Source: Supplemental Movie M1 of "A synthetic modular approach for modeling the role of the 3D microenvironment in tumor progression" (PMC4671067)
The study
The authors culture human WM239A melanoma cells on or inside synthetic PEG hydrogels carrying an MMP-degradable crosslinker and the adhesive peptide CRGDS, alone or with human dermal fibroblasts not in direct contact, and compare cell and cluster behaviour.

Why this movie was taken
The text cites it for the condition without fibroblasts. Single WM239A cells were encapsulated in a hydrogel disk and kept for 7 days to form clusters; the disk was then surrounded by collagen, here without fibroblasts. The images are greyscale and look like transmitted light, with no fluorescent marker apparent; objects lie at different depths, some out of focus. There is one panel. The printed clock runs from 0 to 75 hr over 26 frames, so about 3 h per frame; the start is probably around culture day 8, but the caption does not say. The scale bar has no printed length. The paper does not identify the textured strip at the right edge.

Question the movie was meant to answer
What happens to the size, shape and position of encapsulated melanoma clusters over about three days without fibroblasts?

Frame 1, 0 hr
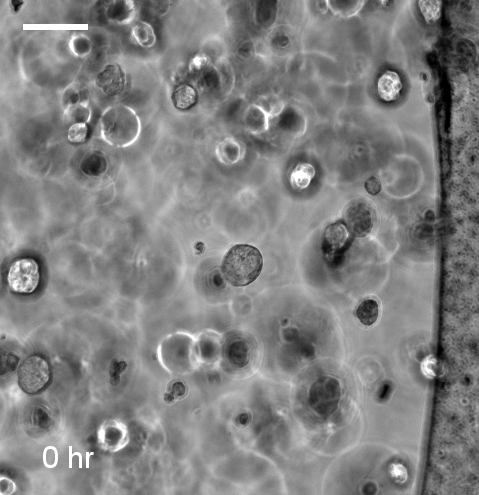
Melanoma cells here are growing inside a covalently crosslinked PEG network whose mesh is far smaller than a cell, so to enlarge or move they must cut the MMP-sensitive crosslinks or push the gel aside. CRGDS gives their integrins something to grip. Each cell was encapsulated singly, so after a week most clusters are probably clonal: daughters stay beside their mother because the matrix holds them there, and cell-cell adhesion probably helps round the group up.

That is the state now. The in-focus clusters are compact and rounded, several with a cobbled surface of tightly packed cells, and the largest near the centre has a smooth, continuous margin. None in focus shows an obvious invading strand or long protrusion. Sizes range widely, from multicellular spheres to small bodies that may be single cells, slow-growing clones or dead remnants. Differences in brightness and the large pale rings mostly reflect depth, so they do not report viability.

The gel ends at a sharp border; the textured material beyond is probably the surrounding collagen, though the paper does not identify it. With no fibroblasts to supply soluble signals, the movie tests what the melanoma cells do by themselves: whether clusters grow in place, change shape, disperse or migrate.

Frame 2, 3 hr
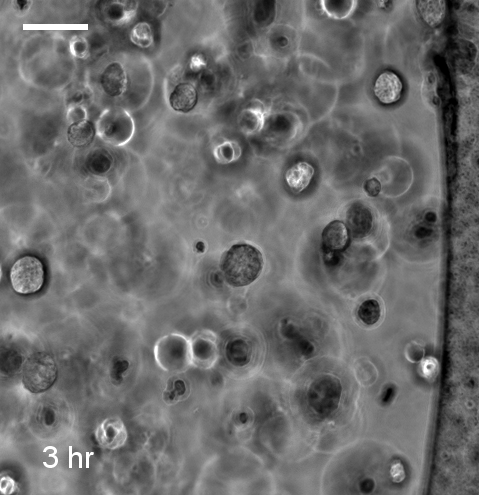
The melanoma clusters are holding their places in the gel, with no clear growth or invasion over these three hours. The large central cluster, in focus in both frames, keeps essentially the same diameter and smooth outline. That fits the timescale: human melanoma lines generally take a day or more to double, and a cluster must also cut or displace crosslinked PEG to expand.

Several other clusters look broader and rounder, including the bright one near the upper gel border, but their focus changed at the same time. Clusters at different depths also shifted slightly in different directions, so the gel probably settled, swelled or tilted, and this is not evidence of migration. The irregular upper-left cluster now has a smoother, oval outline; its cells may have compacted, but a focus change could do the same.

The cobbled look I described in the brightest clusters was partly a focus effect, since the one near the upper border now looks finely granular. No cluster in focus has sent out an obvious strand.

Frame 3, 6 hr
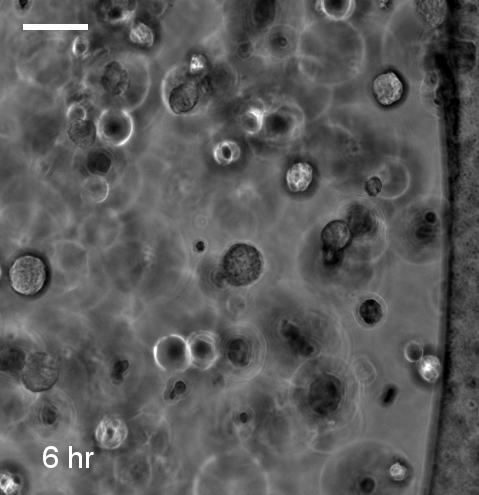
The melanoma clusters are changing shape while staying in place, which suggests their cells are pulling and shifting against one another. The cluster nearest the upper gel border has gone from a smooth oval to an angular outline. The bright cluster inward from it has lost its pointed end and become rounder, with cell-like bumps now showing, and the front cluster of the group right of centre has also rounded up. Actomyosin tension and changing cell-cell contacts could do this within hours, and mitotic rounding might add bumps. Such reshaping probably needs a little slack in the surrounding gel, perhaps from local MMP cleavage, though rotation or refocusing could explain part of it.

The upper-left cluster is bumpy again, so the smoothing I suggested might be compaction did not last.

The large central cluster keeps its diameter, so clear growth is still not measurable. No in-focus cluster shows an invading strand or has crossed the border.

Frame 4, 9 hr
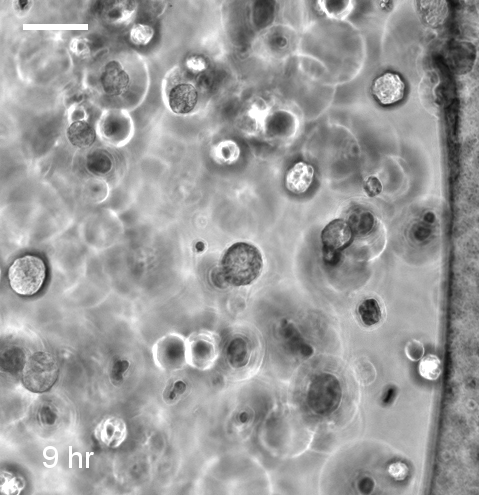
The melanoma clusters keep reshaping where they sit, which fits cells rearranging within a group rather than the group travelling. The cluster nearest the upper gel border, angular at 6 hr, now has a more even, scalloped edge. The cluster inward from it is bumpier and slightly elongated, and the upper-left one has a knob of one or a few cells at its top. Individual cells probably bulge as cortical tension and contacts shift, or as they round for division, but no division can be resolved here.

These changes go in different directions from cluster to cluster, so a uniform gel movement is unlikely to explain them all, though refocusing may contribute. The whole field also brightened, including the cell-free gel, so this does not report a cell response.

The large central cluster's diameter is unchanged. Net growth remains undetectable, and no in-focus cluster has extended a clear strand or reached the collagen.

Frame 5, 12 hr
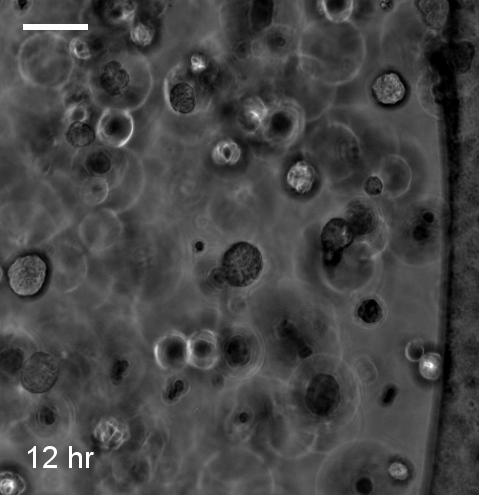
The melanoma clusters are still remodelling in place, and the shape changes are reversible. The cluster inward from the upper-border one, slightly elongated at 9 hr, is rounder again but still bumpy, and its small neighbour toward the collagen has gone from a faceted oval to a nearly round body. The upper-left cluster's single knob has given way to several lobes, while the cluster beside it has narrowed from round to oval. Such back-and-forth probably reflects cells shifting and contracting against their neighbours without a sustained outward push, although rotation or refocusing could contribute.

The large central cluster's diameter is unchanged within measurement error, so any division over 12 hours has not produced clear expansion. No in-focus cluster has extended a strand or moved toward the collagen. The whole field, cell-free gel included, darkened together, so the dimmer clusters are not evidence of cell death.

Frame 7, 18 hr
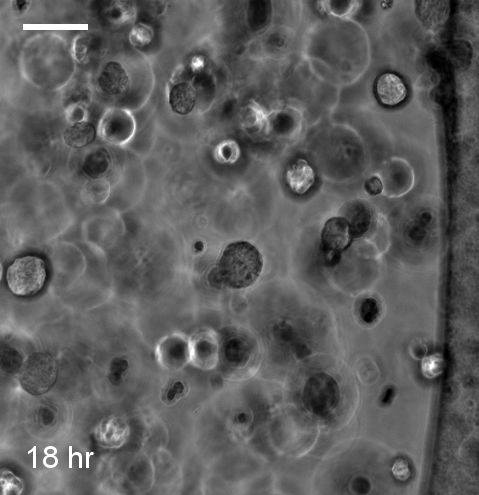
The melanoma clusters keep remodelling their surfaces without leaving their sites, and neighbours follow separate courses. The cluster nearest the upper gel border was still scalloped at 15 hr but has a smoother outline by 18 hr, perhaps because tension at its edge has drawn bulging cells back in. The next cluster inward became blocky, then elongated, and now carries small rounded protrusions at one end. These could be blebs, where pressure pushes membrane off the actin cortex, or small cells or fragments being shed; one time point cannot distinguish them, and they are not an invading strand.

The large central cluster is beginning to enlarge: it stays in focus and is about 5% wider than at 12 hr, broader along both axes. That fits slow proliferation against the resisting gel, although cell swelling could do the same. The upper-border cluster is no wider, so the clusters are not all gaining together. The small body beside the central one is more distinct, probably through focus, so I would not call it a bud. No in-focus cluster has moved clearly toward the collagen.

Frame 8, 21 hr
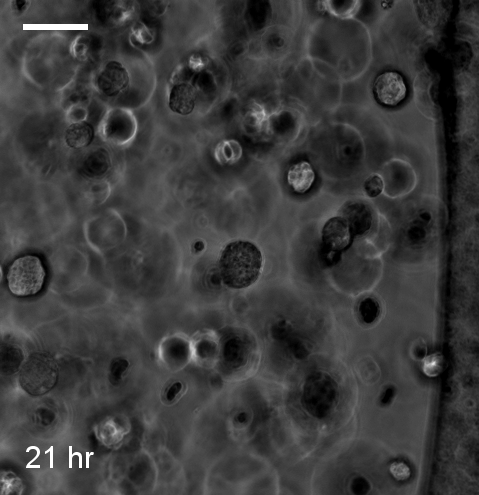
The melanoma clusters are still turning over their surface shape without a lasting outward push. The small protrusions on the cluster inward from the upper-border one have gone by 21 hr, leaving a compact oval with a lumpy but closed edge. No separate pieces remain visible beside it, so retracted blebs or cells drawn back in now look more likely than shedding, although rotation or loss of focus could hide fragments. Actomyosin contraction beneath the membrane probably pulls such bulges in within the hours between frames.

The upper-border cluster, smooth at 18 hr, is slightly faceted again, and the upper-left cluster again shows a rounded lobe at its top, so neither has settled into a stable form.

The large central cluster holds the width it gained by 18 hr but adds nothing measurable in these three hours. Keeping the gain favours real growth over a passing bulge, at a rate that needs more than one interval to see. Its small companion has faded, consistent with a different depth. No in-focus cluster shows an invading strand or clear travel toward the collagen.

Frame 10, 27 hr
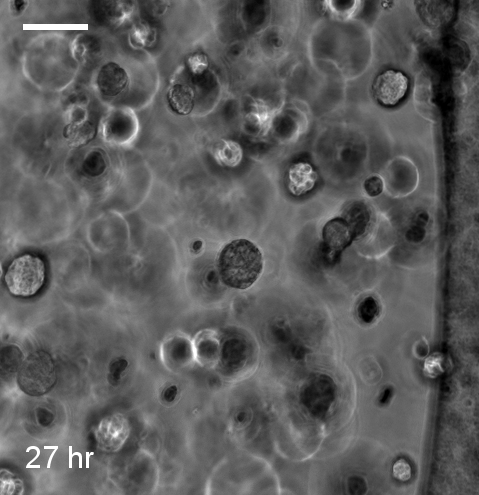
The melanoma clusters are enlarging slowly while their surface cells keep shifting. By 27 hr the large central cluster, the one near the upper gel border and the bright one at the far side of the gel are each about 3-4% wider than at 21 hr, and the central one is now about 12% wider than at the start. The spacing between them changed by no more than about 1%, so uniform gel swelling is an unlikely cause. Slow division with local MMP cleavage of crosslinks would fit. Focus could broaden the two brighter clusters slightly, but the central one has stayed in focus throughout.

The cluster inward from the upper-border one passed from a compact oval to separate rounded bulges, probably whole cells bulging or rounding up as tension and contacts shift. The upper-left cluster lost its top lobe, while a round cluster below it elongated and gained a side lobe, so remodelling remains local and reversible.

No in-focus cluster shows an invading strand or clear travel into the collagen. The field-wide brightening includes cell-free gel, so it does not report a cell response.

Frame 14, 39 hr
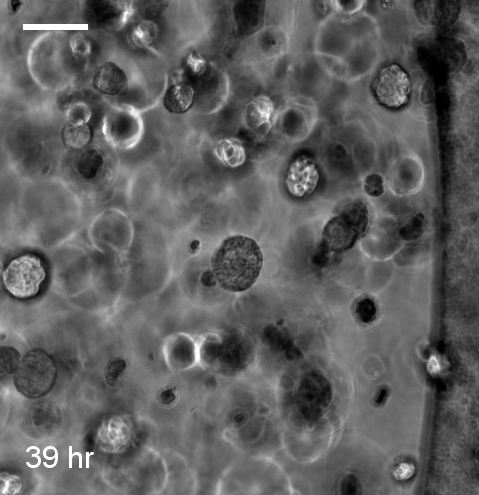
The melanoma clusters are growing in place more plainly now. The large central cluster widened progressively and is about 12% broader than at 27 hr, with a closed, rounded margin. The upper-border cluster and its inward neighbour also enlarged, the former mainly by lengthening along the gel border, and the round cluster at the lower far side is about 8% wider. Spacing between clusters changed by only about a percent, so gel swelling cannot account for this, and the central cluster stayed in focus. Division is probably adding cells, with MMP cleavage of crosslinks and outward pressure making room, though cell swelling could contribute.

The inward cluster's separate bulges gave way early to a smoother oval packed with cell-sized compartments, suggesting that its cells knit back together. The round cluster that had gained a side lobe by 27 hr is rounded again.

The dark body now abutting the central cluster was already beside it, so it is probably not a new bud. No in-focus cluster has sent a strand toward the collagen.

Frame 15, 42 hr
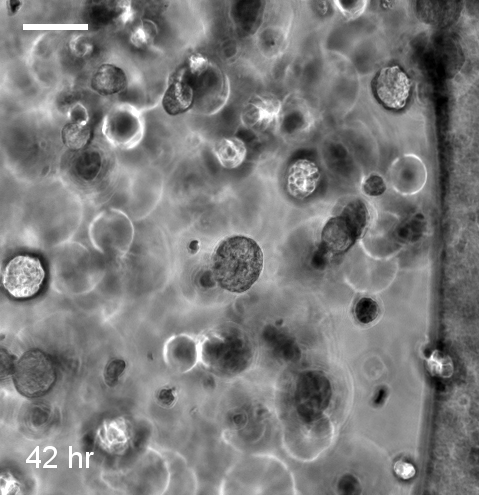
The melanoma clusters mostly rearrange over these three hours. The large central cluster stays in focus and is only 1-2% wider, the small step expected if growth depends on division and on local loosening of the gel.

The bright cluster at the far side of the gel has partly filled the notch in its edge and is rounder, probably because cells moved into the gap or edge tension pulled it smooth. The cluster inward from the upper-border one is shorter and rounder, with a bumpier edge and distinct cell-sized compartments. Its projected area hardly changed, so its cells probably redistributed without reversing its earlier gain.

The small cluster at the collagen border now straddles the edge, having lain mostly on the gel side at the start, and shows several rounded, cell-like parts. Its cells may be spreading or dividing, but refocusing could make them look more separate. Two things have changed its place: the gel edge has drawn back slightly and the cluster has shifted outward, as have out-of-focus ringed clusters deep inside the gel. A movement shared with those clusters is not evidence of invasion, and no in-focus cluster has extended a strand.

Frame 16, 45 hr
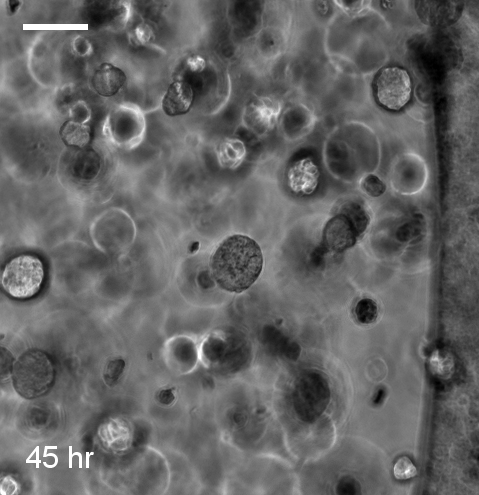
The melanoma clusters keep reshaping where they sit, and smaller groups and bodies change most. The small cluster just below the upper-left one goes from round to faceted, with a notched edge, while the upper-left cluster regains a lobe at its top, the same kind of bulge that came and went earlier. The small bright body at the lower gel border turns from rounded to nearly triangular. In groups of few cells, one cell's shift in cortical tension or adhesion probably alters the whole outline. Focus also changed, as the sharper depth rings show, so some of the angularity may be optical.

The large central cluster stays round and is at most a couple of per cent wider, too little to call growth over three hours. The border cluster's cell-like parts are less distinct and it is no broader, so the spreading I suggested at 42 hr is not supported. No in-focus cluster has sent out a clear invading strand or moved into the collagen.

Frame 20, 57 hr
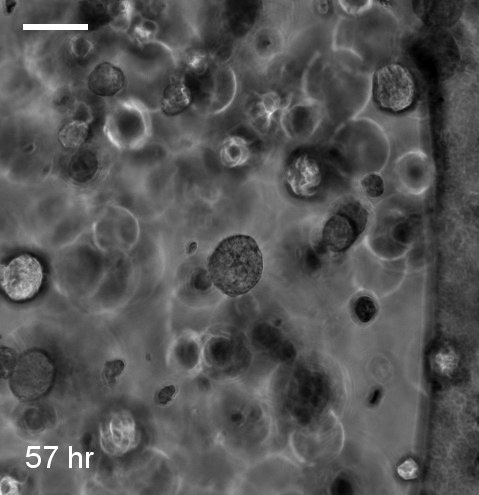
The melanoma clusters continue to grow in place, while the small cluster at the collagen border has come to lie beyond the gel edge. The large central cluster is about 7% broader than at 45 hr, still in focus with a closed, rounded margin, and the round cluster at the lower far side gained a similar amount. The upper-border cluster is about 10% broader, though altered contrast makes me trust its gain less. Continued division, with the gel cut or pushed aside, probably explains this.

The border cluster straddled the edge at 45 hr and appears wholly on the collagen side by 57 hr. Out-of-focus ringed clusters well inside the gel shifted the same way by a similar amount, while the gel edge and many dark bodies moved the opposite way. A depth-dependent shift of gel or optics therefore explains the crossing more simply than migration, and the cluster shows no leading strand; true exit is not excluded.

The cluster inward from the upper-border one narrowed, then broadened again by 57 hr. The upper-left cluster gradually lost its top lobe, and the small pointed cluster inward from it rounded up by 51 hr but was drawn out again by 57 hr, so these bulges still do not develop into invading strands.

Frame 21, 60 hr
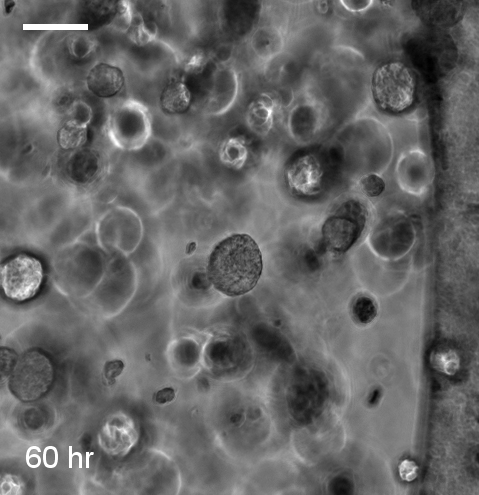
The melanoma clusters rearrange in place while growth creeps on: the large central cluster, with its closed margin, is only 1-2% wider than at 57 hr, as expected if expansion depends on slow division and gradual yielding or cleavage of the gel. The upper-border cluster also looks a few per cent wider, but its focus is less constant.

Local reshaping continues. The front cluster of the group right of centre changes from round to blockier with a flatter upper edge, while the small cluster inward from the upper-left one becomes rounder. Opposite changes in neighbouring clusters probably reflect local shifts in cortical tension and cell contacts, although the changed ring patterns show that focus also shifted and may explain part of this.

The small cluster just beyond the gel border shows rounded, cell-like parts distinctly again, while its centre moves very little in these three hours. The parts stay together, so this is probably refocusing rather than dispersal. No in-focus cluster has sent a clear strand into the collagen.

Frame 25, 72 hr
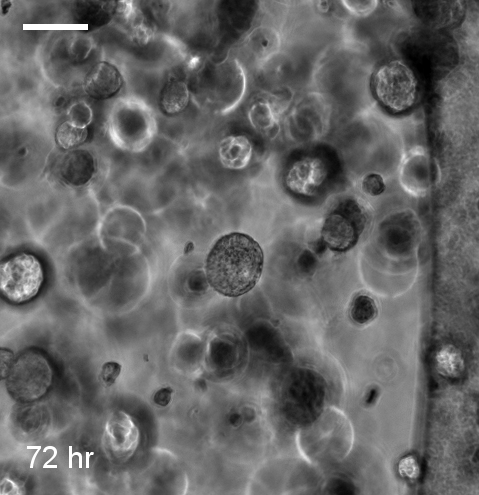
The melanoma clusters continue their slow growth in place, plain over twelve hours though barely so over three. The large central cluster is about 5% broader than at 60 hr, still in focus with a closed, rounded margin, and the upper-border cluster is slightly wider. Continued division, with the gel cut or pushed aside around the group, remains the likely cause.

The small bright cluster between these two goes from a ragged, ring-like body to a larger, rounder one with distinct cell-sized compartments, most of the rounding occurring by 66 hr. Its cells may have packed more evenly or divided, though better focus probably adds to the clarity. The bright cluster at the lower far side elongates instead, so neighbours still reshape independently.

The cluster just beyond the gel border keeps its place, and its separate lobes have given way to a compact, rounder group. That argues against its cells dispersing into the collagen, although focus may contribute. No in-focus cluster has extended a clear strand or travelled appreciably in this interval.

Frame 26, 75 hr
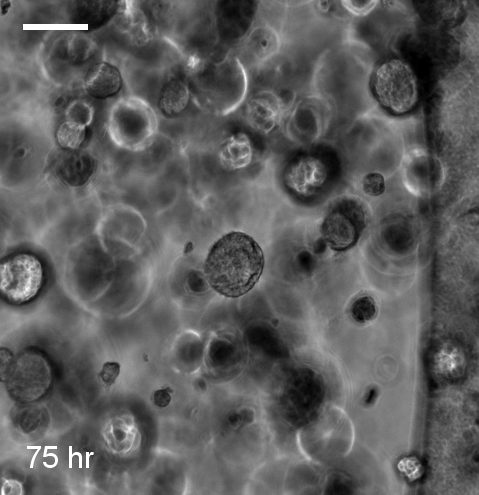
The melanoma clusters end the movie still rounded, reshaping faster than they grow. The large central cluster is only about 1% broader than at 72 hr, but has gained 45-50% in diameter over 75 hours. If it is near-spherical, its volume has about tripled, consistent with slow net division as the gel is cleaved or displaced, although cell swelling could contribute.

The bright cluster at the lower far side is rounder again, with distinct cell-sized compartments, so its elongation at 72 hr was temporary. The small body at the lower gel border now shows several rounded lobes, while the small bright cluster above the central one is more irregular. Cells probably bulge and shift within these groups, though focus contributes.

No in-focus cluster has extended an invading strand. The small border cluster still appears just beyond the gel edge, but ringed clusters inside the gel have shifted the same way, so its position does not establish migration into the collagen. Without fibroblasts, these cells visibly expand and rearrange locally but are not seen to disperse; the fibroblast effect itself needs the companion condition.

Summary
Each melanoma cluster sits in a crosslinked PEG network, so its cells can enlarge only by cutting MMP-sensitive crosslinks or pushing the gel aside, while cell contacts and cortical tension probably keep the group round. In comparable gels the mesh is tens of nanometres, and MMP inhibition stops fibrosarcoma cells migrating (PMC3857815). Over the first 12 hr, surfaces bulged and smoothed with little net growth. The large central cluster then grew continuously. Its mean diameter was about 12% above the start at 27 hr, 38% at 57 hr and 48% at 75 hr; if it is near-spherical, its volume roughly tripled. That fits division with a volume doubling time near two days, although mitosis and MMP activity were not seen and cell swelling could contribute. Growth was fastest in the middle of the movie and slower after about 51 hr. The upper-border and round lower far-side clusters enlarged by a similar proportion. Meanwhile bulges came and went within hours, notably on the cluster inward from the upper-border one (18-27 hr), and no in-focus cluster formed an invading strand.

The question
The movie answers partly. Size is clearest: the large central cluster, in focus throughout, is plainly bigger at 27, 57 and 75 hr than at 0 hr, while a few small bodies do not change. Shape is also fairly clear: clusters stay compact, with reversible bulging and modest elongation, the upper-border one lengthening along the gel edge. Position is less certain. Most in-focus clusters shift little, but the small border cluster, mostly on the gel side at first, is centred on the edge near 45 hr and appears wholly beyond it from 57 hr. Ringed clusters inside the gel move the same way by nearly as much over the same hours, so a depth-dependent shift is more likely than migration. The paper's Movie M2, whose condition I could not confirm, shows a cluster sending out pointed strands and a single cell by 21-24 hr; nothing like that is visible here. No fibroblast effect can be inferred from this movie alone.

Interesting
1. Growth is unequal. Large clusters enlarge, while the small dark body beside the central cluster, and a compact dark one between it and the gel border, keep their size for 75 hr. They may be quiescent clones, dying cells or debris. I am confident of the difference, not the cause. EdU, Ki67 and viability staining with tracked lineages would separate these.

2. Apparent movement sorts with focus. Many dark bodies and the gel edge shift away from the collagen, while bright or ringed clusters, including the border cluster, shift toward it. The gel may be tilting or shearing, perhaps through uneven swelling or degradation, or a changing illumination angle may displace different depths differently; true exit of the border cluster remains possible. Beads and confocal stacks, with cell-free gels as controls, would test this.

3. Surface bulges reverse as clusters grow. This may reflect actomyosin tension rearranging cells without breaking contacts. Confidence is moderate, because focus and rotation contribute. Membrane and F-actin reporters with ROCK inhibition would test tension; MMP inhibition would test whether gel cleavage is needed.

